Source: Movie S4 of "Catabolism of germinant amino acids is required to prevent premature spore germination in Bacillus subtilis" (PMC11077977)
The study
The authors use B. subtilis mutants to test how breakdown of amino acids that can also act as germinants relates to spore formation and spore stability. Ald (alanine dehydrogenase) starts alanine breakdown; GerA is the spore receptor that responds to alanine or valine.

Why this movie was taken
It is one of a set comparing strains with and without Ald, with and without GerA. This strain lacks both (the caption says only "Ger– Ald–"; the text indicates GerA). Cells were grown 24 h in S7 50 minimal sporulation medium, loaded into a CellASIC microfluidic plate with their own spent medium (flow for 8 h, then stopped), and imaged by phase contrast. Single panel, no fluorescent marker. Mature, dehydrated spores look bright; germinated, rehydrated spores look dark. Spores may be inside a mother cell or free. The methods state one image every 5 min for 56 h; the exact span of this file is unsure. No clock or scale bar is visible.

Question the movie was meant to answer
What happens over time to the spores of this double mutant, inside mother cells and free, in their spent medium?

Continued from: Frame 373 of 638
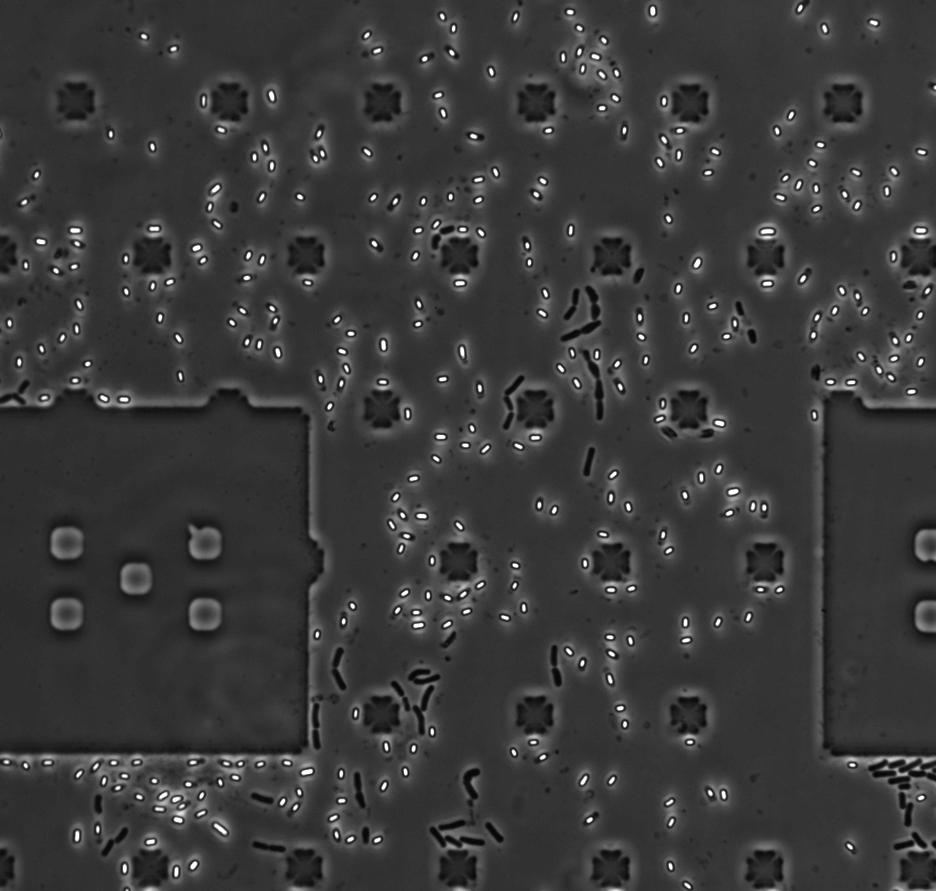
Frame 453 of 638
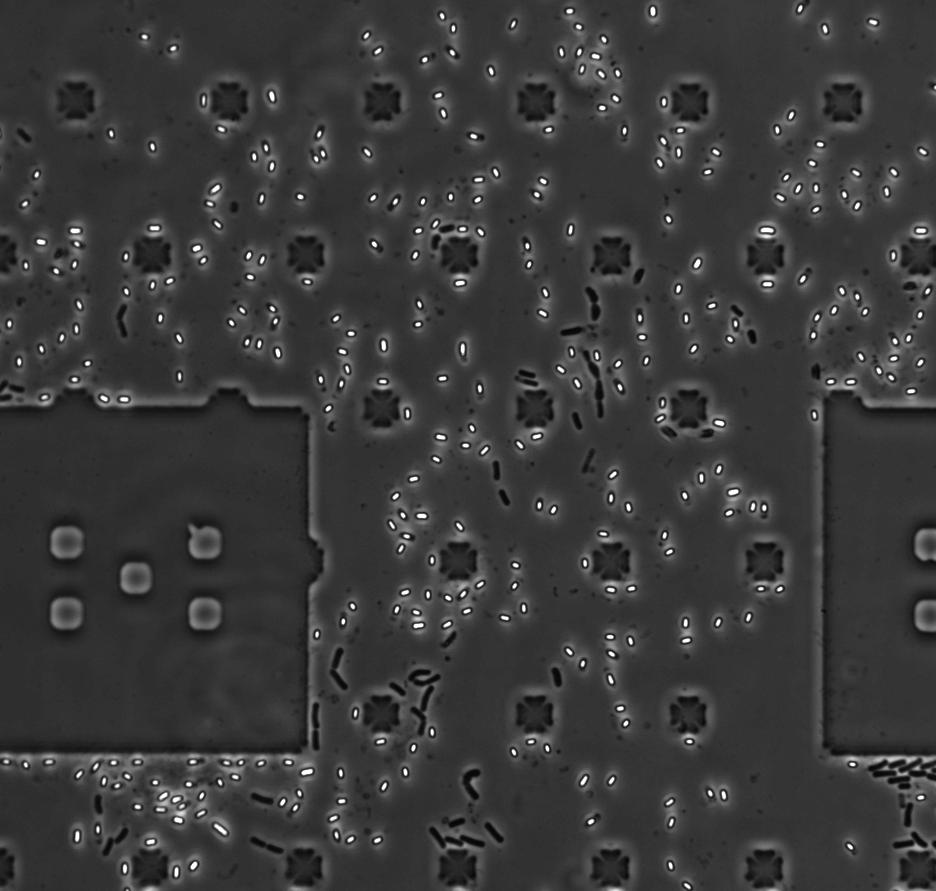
Cell death is now overtaking division in the vegetative minority. A linked pair near the lower-centre pillar shows it best: one sister fades to a faint remnant in place, then disappears, while the other stays dark at the same spot. The rod below the central chain thins and pales without moving, ending as a grey ghost. Dark contrast comes from dense cytoplasm, so this fading means contents are leaking out, and it strengthens the earlier reading of lysis over drift. Starvation with unrestrained autolysins is the probable cause; prophage induction or toxins from sibling cells remain possible. The upper-centre and lower-centre groups also lose or shorten cells, while a few rods still change place around the central pillar, with little growth visible.

The spores, by contrast, remain bright, including those near the dying cells. I see no convincing new darkening or outgrowth, so material released by lysis still does not visibly trigger germination without GerA.

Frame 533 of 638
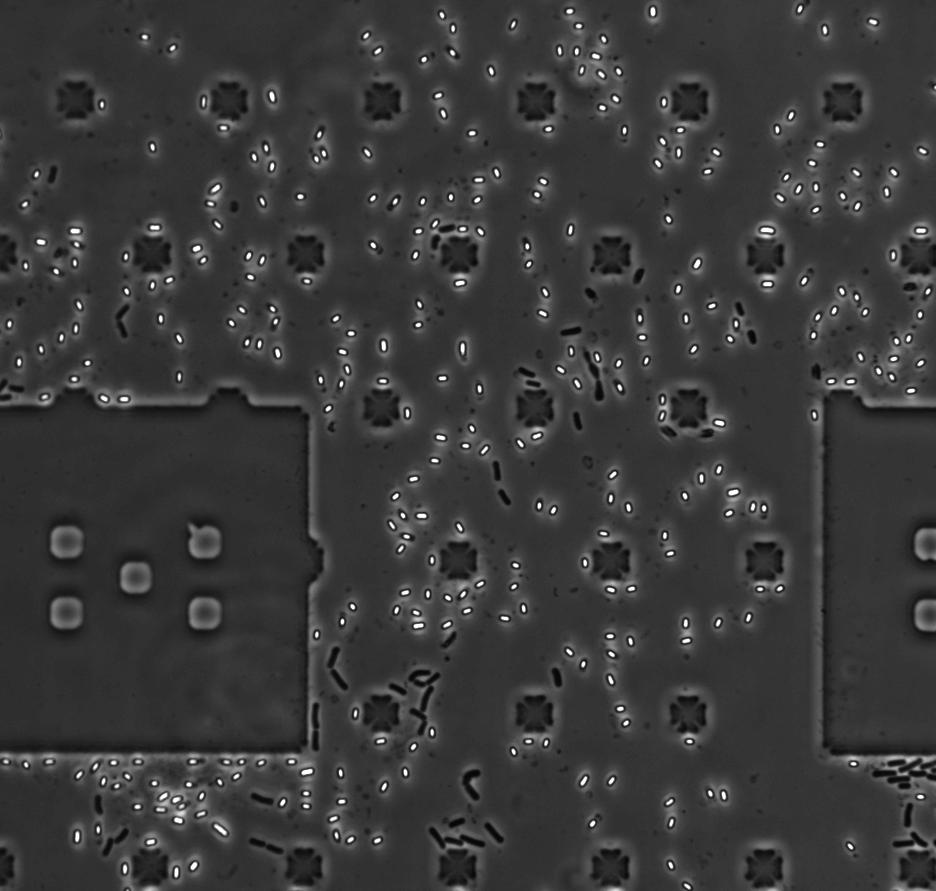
Lysis keeps thinning out the starving vegetative cells, with little growth to replace them. Below the upper-centre pillar, the lower cell of a stacked pair disappears while the upper one stays in place. The central chain loses length at its lower end, and one rod beside the nearby pillar shrinks and thins. The pale ghost below that chain collapses into a small rounded remnant, as expected when a cell loses turgor and its weakened wall no longer holds a rod shape. This supports true lysis, probably autolytic.

One upper-left rod settles beside a spore and then swings back and forth without lengthening. Brownian motion or weak tethering could explain this, so movement alone does not show vigour.

A late mother cell above centre also loses its body, leaving its spore bright. One free spore in the upper left shifts to a pillar instead of germinating. I see no convincing new darkening, and the old dark spore remains inert. Dormancy is outlasting the cells around it, consistent with loss of GerA.

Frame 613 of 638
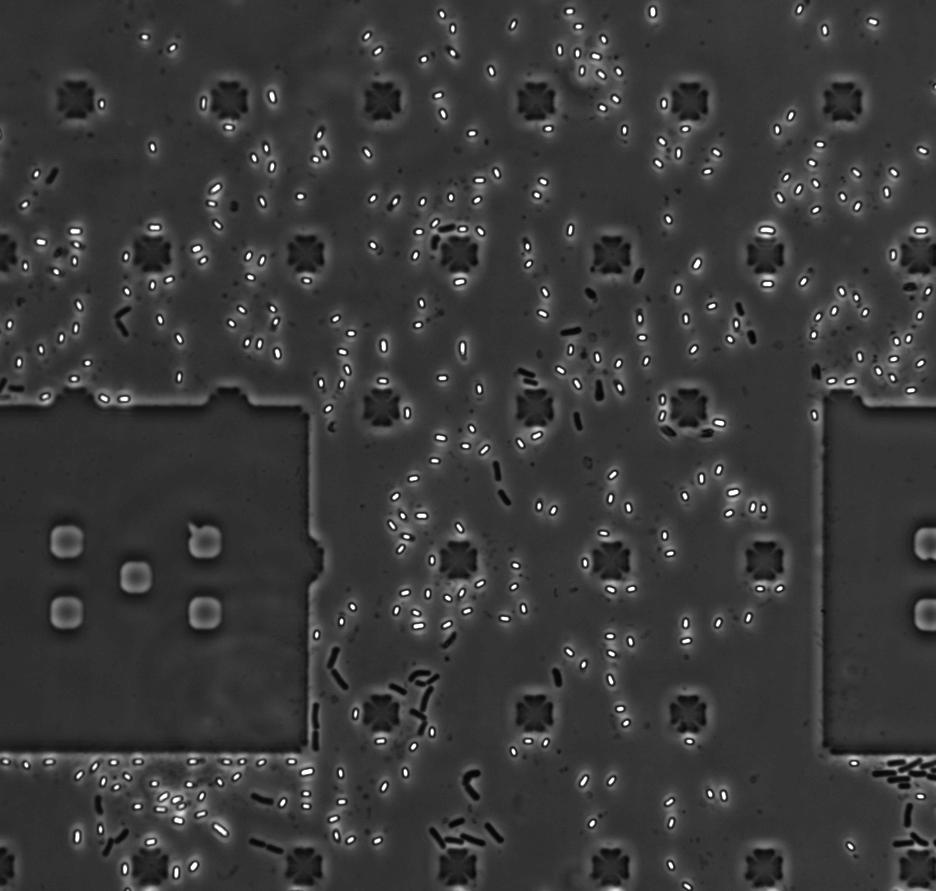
The population is settling into near standstill, with vegetative cells dying or arrested and spores still dormant. The main loss is in the central chain: its upper cells disappear stepwise during the first half of the interval, while the lowest cell stays dark and in place. Nearby spores shift slightly but remain bright. Loss of only part of a stationary chain again favours lysis, probably autolytic, though detachment is possible.

Most other rods, including the bottom-centre group and those by the upper-centre pillar, neither lengthen nor divide. They retain dense cytoplasm, but phase contrast cannot separate quiescent cells from recently dead, intact ones. The upper-left rod only pivots, and the left chain closes its angle slightly.

A few mother cells still hold their spores, so lysis remains incomplete. I see no convincing new darkening, and the old dark spore has not grown out. This supports durable dormancy without GerA, but assigning separate effects to GerA and Ald requires the companion strains.

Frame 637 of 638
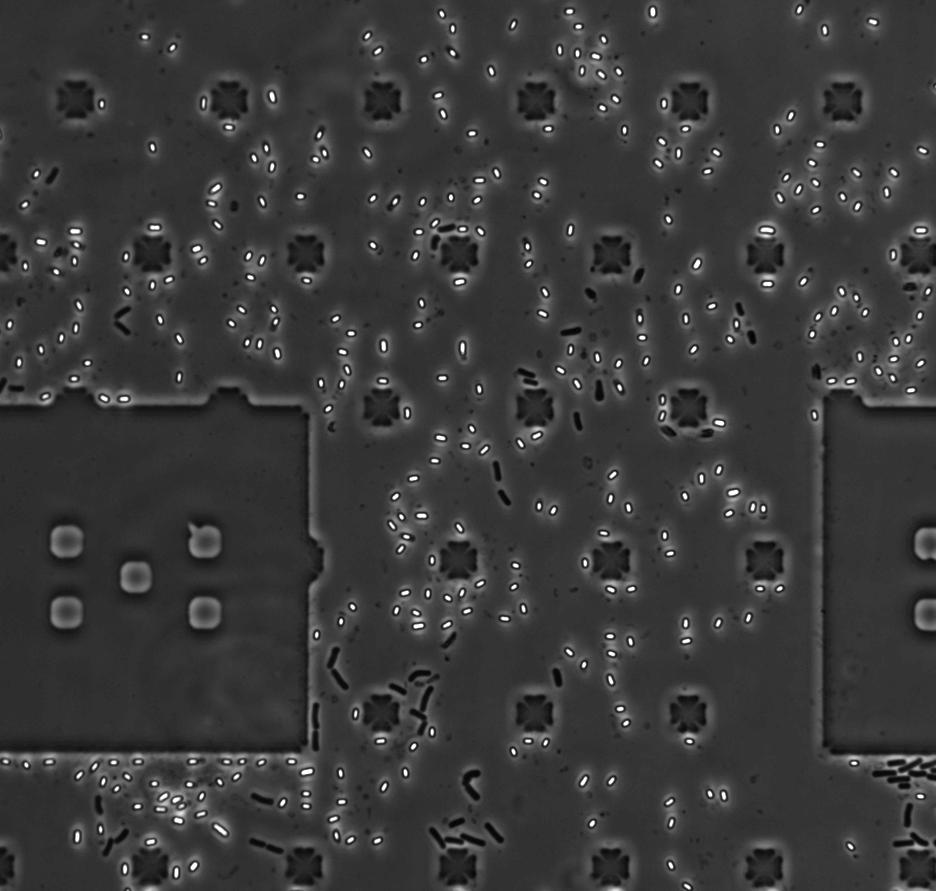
The population has reached near standstill: over this last short interval I see no clear division, elongation, lysis or new spore darkening. The remaining vegetative cells, including the pair by the central pillar and the bottom-centre group, keep their length, position and dense cytoplasm, so the stepwise lysis seen earlier has paused or become too slow to catch.

The spores, free or beside the few persisting dark bodies, stay bright, meaning their cores remain dehydrated, and the old dark spore still has not grown out. Across the movie, the number of bright spores in view hardly changes, staying near 320, so these spores outlasted mother-cell lysis, a brief phase of neighbouring growth, and the death of many growers.

The companion movies give this meaning. In the strain that lacks Ald but keeps GerA, bright spores fall to about half, and many darken while still inside their mother cells; in the strain that lacks only the receptor, nearly all stay bright, as here. Losing Ald thus appears to expose spores to a germinant, probably alanine, that acts through GerA, and removing GerA leaves them unresponsive to it.

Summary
Starving *B. subtilis* mother cells each build one dehydrated, phase-bright spore, then lyse and release it. At frame 1 many spores are still enclosed. Release is asynchronous: many are free by frame 213 and nearly all by frame 637, and almost all stay bright; the number of bright spores in view stays near 320 throughout.

A spore-free minority follows another course. These cells elongate into chains by frames 43–65, then divide and disperse through about frame 213, while growth slows from about frame 100 onward. They probably used residual nutrients. A first cell fades in place near frame 103; from about frame 235 more vanish or fade in place, with their neighbours still there, which points to lysis, probably autolytic. Lysis continues past frame 453, and the survivors are nearly static by frame 637.

Only frame-based timing is secure. If the roughly 319 distinct images are 5 min apart, the file covers about 26.5 h (frames 65, 213 and 453 near 2.7, 9 and 19 h); if it spans 56 h, these times roughly double. Pumped flow would therefore have stopped between about frames 90 and 190, although loose cells keep shifting, less and less, for long afterwards.

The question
Spores of this double mutant overwhelmingly stay phase-bright, inside mother cells and after release. Compare frame 1 (many enclosed) with frames 213, 453 and 637 (mostly free). Neither release, neighbouring growth (frame 65) nor later cell lysis (frame 453) triggered visible general germination. There are two exceptions. One free upper-left spore fades from frame 1, has only a grey core by frame 43 and is wholly dark by about frame 59, without outgrowth. One round, spore-sized body near the bottom centre, already dark at frame 1, elongates from about frame 53, divides by frame 213, and is almost certainly a germinated spore growing out.

The movie answers the descriptive question clearly for spores that stayed in view. For mechanism, the companion movies help: with Ald missing but GerA present, bright spores fall to about half and many darken inside mother cells, while the receptor mutant with Ald stays bright like this one. So the instability caused by losing Ald appears to need GerA. That alanine itself is the signal is not shown by any of these images. Brightness also does not prove viability, and rare events or spores that drifted away could be missed.

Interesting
1. One germinated spore grows out without Ald or GerA. The round dark body near the bottom centre doubles in length between frames 65 and 103, slows, and divides by frame 213; one daughter leaves by frame 221 and the other lyses in place around frames 333–353. In other work, alanine dehydrogenase controls alanine-induced outgrowth [PMC5754360], so this cell probably used other nutrients. I am confident of the growth and nearly so of its spore origin. Imaging from before release would show how it germinated.

2. The growing minority shows no obvious new bright spores, even as growth stops (frames 213–637). These cells may fail to activate Spo0A, or abort sporulation. I am moderately confident of the observation, but not of the cause. Early sporulation reporters and Ald complementation would test it.

3. Starvation lysis is selective: one linked cell vanishes while its neighbour persists (frames 229–613), and a packed group beside the lower-right barrier largely remains in frames 453 and 637. This could reflect differences in autolysin activity, energy state or shelter. I am fairly confident that survival varies, less so about shelter. Membrane-potential dyes, autolysin mutants and prophage-cured strains would help.

4. The exceptional upper-left spore is dim from the start, fades over about 16 images, then turns fully dark in a quick step near frame 57 and stays without outgrowth through frame 637. It may have germinated spontaneously and then stalled, or leaked and rehydrated after damage. I am confident about the darkening, not about its viability. Single-spore calcium-dipicolinate measurements, a viability dye and a switch to rich medium could distinguish these.

